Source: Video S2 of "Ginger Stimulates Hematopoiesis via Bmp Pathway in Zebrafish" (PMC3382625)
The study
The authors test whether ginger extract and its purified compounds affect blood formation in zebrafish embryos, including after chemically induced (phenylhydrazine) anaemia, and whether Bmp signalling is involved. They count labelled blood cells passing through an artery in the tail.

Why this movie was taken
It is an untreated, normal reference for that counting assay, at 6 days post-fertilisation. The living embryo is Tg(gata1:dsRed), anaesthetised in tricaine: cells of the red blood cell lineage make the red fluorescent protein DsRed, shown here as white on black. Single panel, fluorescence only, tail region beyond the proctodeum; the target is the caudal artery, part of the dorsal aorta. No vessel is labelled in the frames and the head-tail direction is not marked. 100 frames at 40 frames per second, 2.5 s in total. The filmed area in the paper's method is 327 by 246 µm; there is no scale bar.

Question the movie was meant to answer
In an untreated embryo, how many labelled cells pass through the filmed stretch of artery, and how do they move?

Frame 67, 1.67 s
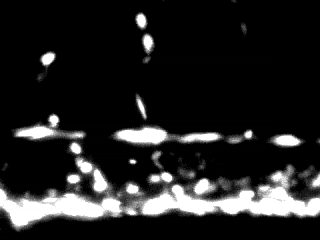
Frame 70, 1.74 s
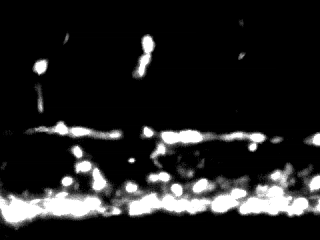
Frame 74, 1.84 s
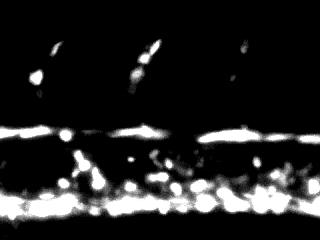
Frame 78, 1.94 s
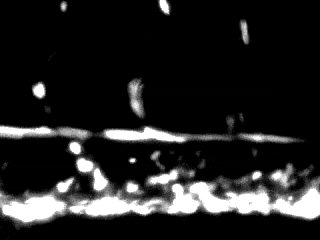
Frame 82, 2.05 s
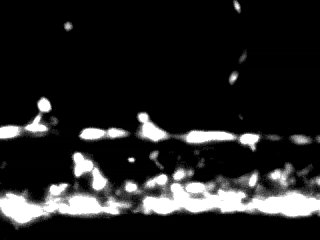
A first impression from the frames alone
A forked plexus channel seems plugged on one limb, and cells exit by the other. Descending cells reach the top of a small arch around a dark, cell-free island. Those that move on take the trunkward limb; the opposite limb is occupied throughout by a stationary wedge. From about 1.64 s a rounded signal is present at the apex and ends up against the wedge (2.25-2.50 s), its centre shifting only a few micrometres, while another cell slides off by the open limb. This fits a one-sided plug diverting cells at a fork, with the next cell docking on it. It may also help explain why descent in this intersegmental vein is slowest, about 0.1 mm/s, although vessel calibre could do the same. Identity at the apex is uncertain where signals merge (1.74-1.84 and 2.05-2.20 s).

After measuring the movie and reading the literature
Blood cell settles beside stuck cells at fork
In one normal 6-day zebrafish tail, blood cells coming down a small vein all leave a fork by the same side, while one body stays in a short pocket next to stationary cells on the other side as later cells pass it; whether those cells plug a vessel could not be tested.

Two limits come first. Nothing in this movie labels vessel walls or plasma, so whether the stationary wedge blocks a vessel cannot be tested. And the one consequence that could be measured, slowing of the vein, did not appear when the new cell docked: the lower channel ran at 87 um/s before and 99 after. Everything below is one fork in one embryo over 2.5 s.

At six days, tail blood returns through intersegmental veins into the venous side of the haematopoietic tissue. The most trunkward vein in view ends at a small fork over a dark island, with one active limb leading trunkward and, opposite, a short pocket ending at stationary cells. Of about six bright arriving bodies, about five left trunkward, one stayed, and none was seen beyond the wedge. Synthetic cells placed beyond it were found in 20 of 20 trials at moderate brightness, so bright passages would not have been missed; three small peaks there, before docking, may be glow from the vein, and faint passage is not excluded.

The two earlier bright arrivals did not fill the pocket. From frame 62 it was filled without a break to the last frame, 39 frames. At frames 63-66 a rounded body separated, one part leaving and one staying; later bodies joined and a large one left. Areas balance only roughly (318 px in, 276 out and remaining), the settled body shrinks from about 136 to 96 px, and signals merge in frames 79-90. That it is one and the same cell is therefore inferred.

The wedge is not one unchanged cell. It begins as two bodies with a narrow neck, and the upper settles onto the lower during the first second, before docking; a neighbouring stationary cell does not shift. After docking the wedge's far edge grows and the control's does not, but that edge had been nearly as large at the start. Packing of a column would look like this; so would a resident cell changing shape.

Stationary bright cells are common here and in four of five other movies, so resident cells beside a wall recess remain a close rival. No comparable fork was resolved elsewhere.

The source paper's text and the figures of this assay, including S7 and S8, report arterial counts only. The nearest paper opened describes red cells lingering at branch apices in mammals. What is left as new is a single case beside stationary labelled cells in larval haematopoietic tissue. Literature searching was limited. An endothelial label with plasma dye, filmed for minutes, would decide it.

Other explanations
1. Resident erythroid or progenitor cells outside the lumen, the docked body being in a wall recess (about 0.4). For: stationary cells in 4 of 5 other movies and elsewhere in this one; no distal passage. Against: an arriving body enters and touches the wedge. Untested without an endothelial label.
2. Ordinary lingering at a branch apex, with release after the movie ends (about 0.3, overlaps the others). For: cells drape over both sides. Against: pocket filled 39 frames, apex stays earlier 6 (truncated) and 10; only two comparisons.
3. Successive cells swapping into the same spot (about 0.25). For: merged frames 79-90, area drop. Against: rough area balance; pocket never empties.
4. Overlap in depth (about 0.15). Widefield cannot exclude it; sideways movement into the pocket argues against.
5. Drift, splice or focus artefact (under 0.03).
6. A fragment torn off at frames 73-77: unlikely, since a dim leading body of 17-26 px is already visible at frames 59-65.

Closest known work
Nearest: PMC13351919 (opened by keyword): red cells linger at bifurcation apices in mammalian microvessels in vivo and this alters partitioning. Same: apex stay at a fork. Differs: cells go on into either of two branches; no stationary cells described in the passages read.
PMC5747476 (opened by keyword): a red cell in a zebrafish intersegmental artery lowers entry of the next. Same: organism, occupancy affects routing. Differs: moving cells, arteries.
PMC5054008 (opened by keyword): red cells tracked and modelled in the caudal vein plexus at 32 hpf; no lodged cell in the passages returned.
PMC10706262 (opened by keyword): plexus pillars and meshes with gata1:dsRed; redundant branches removed by about 3 dpf; no plugging in passages returned.
PMC13681361 (listing only): capillary stalling in mammalian brain.
Left as new: one example of an arriving cell staying beside stationary labelled cells at a venous fork in 6-day haematopoietic tissue.

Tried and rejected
Slowing of the vein by docking: not seen. Passage beyond the wedge: no bright passage; sensitivity checked with synthetic cells; three small peaks (frames 45, 56, 57) remain unexplained and may be vein glow. Tearing of a cell: the sliver was a separate dim body. A matching docking in ISV2 or S10: not found. Far-edge growth as proof of pressure: control cell does not grow, but the edge began at 7.6 px, so kept as weak.

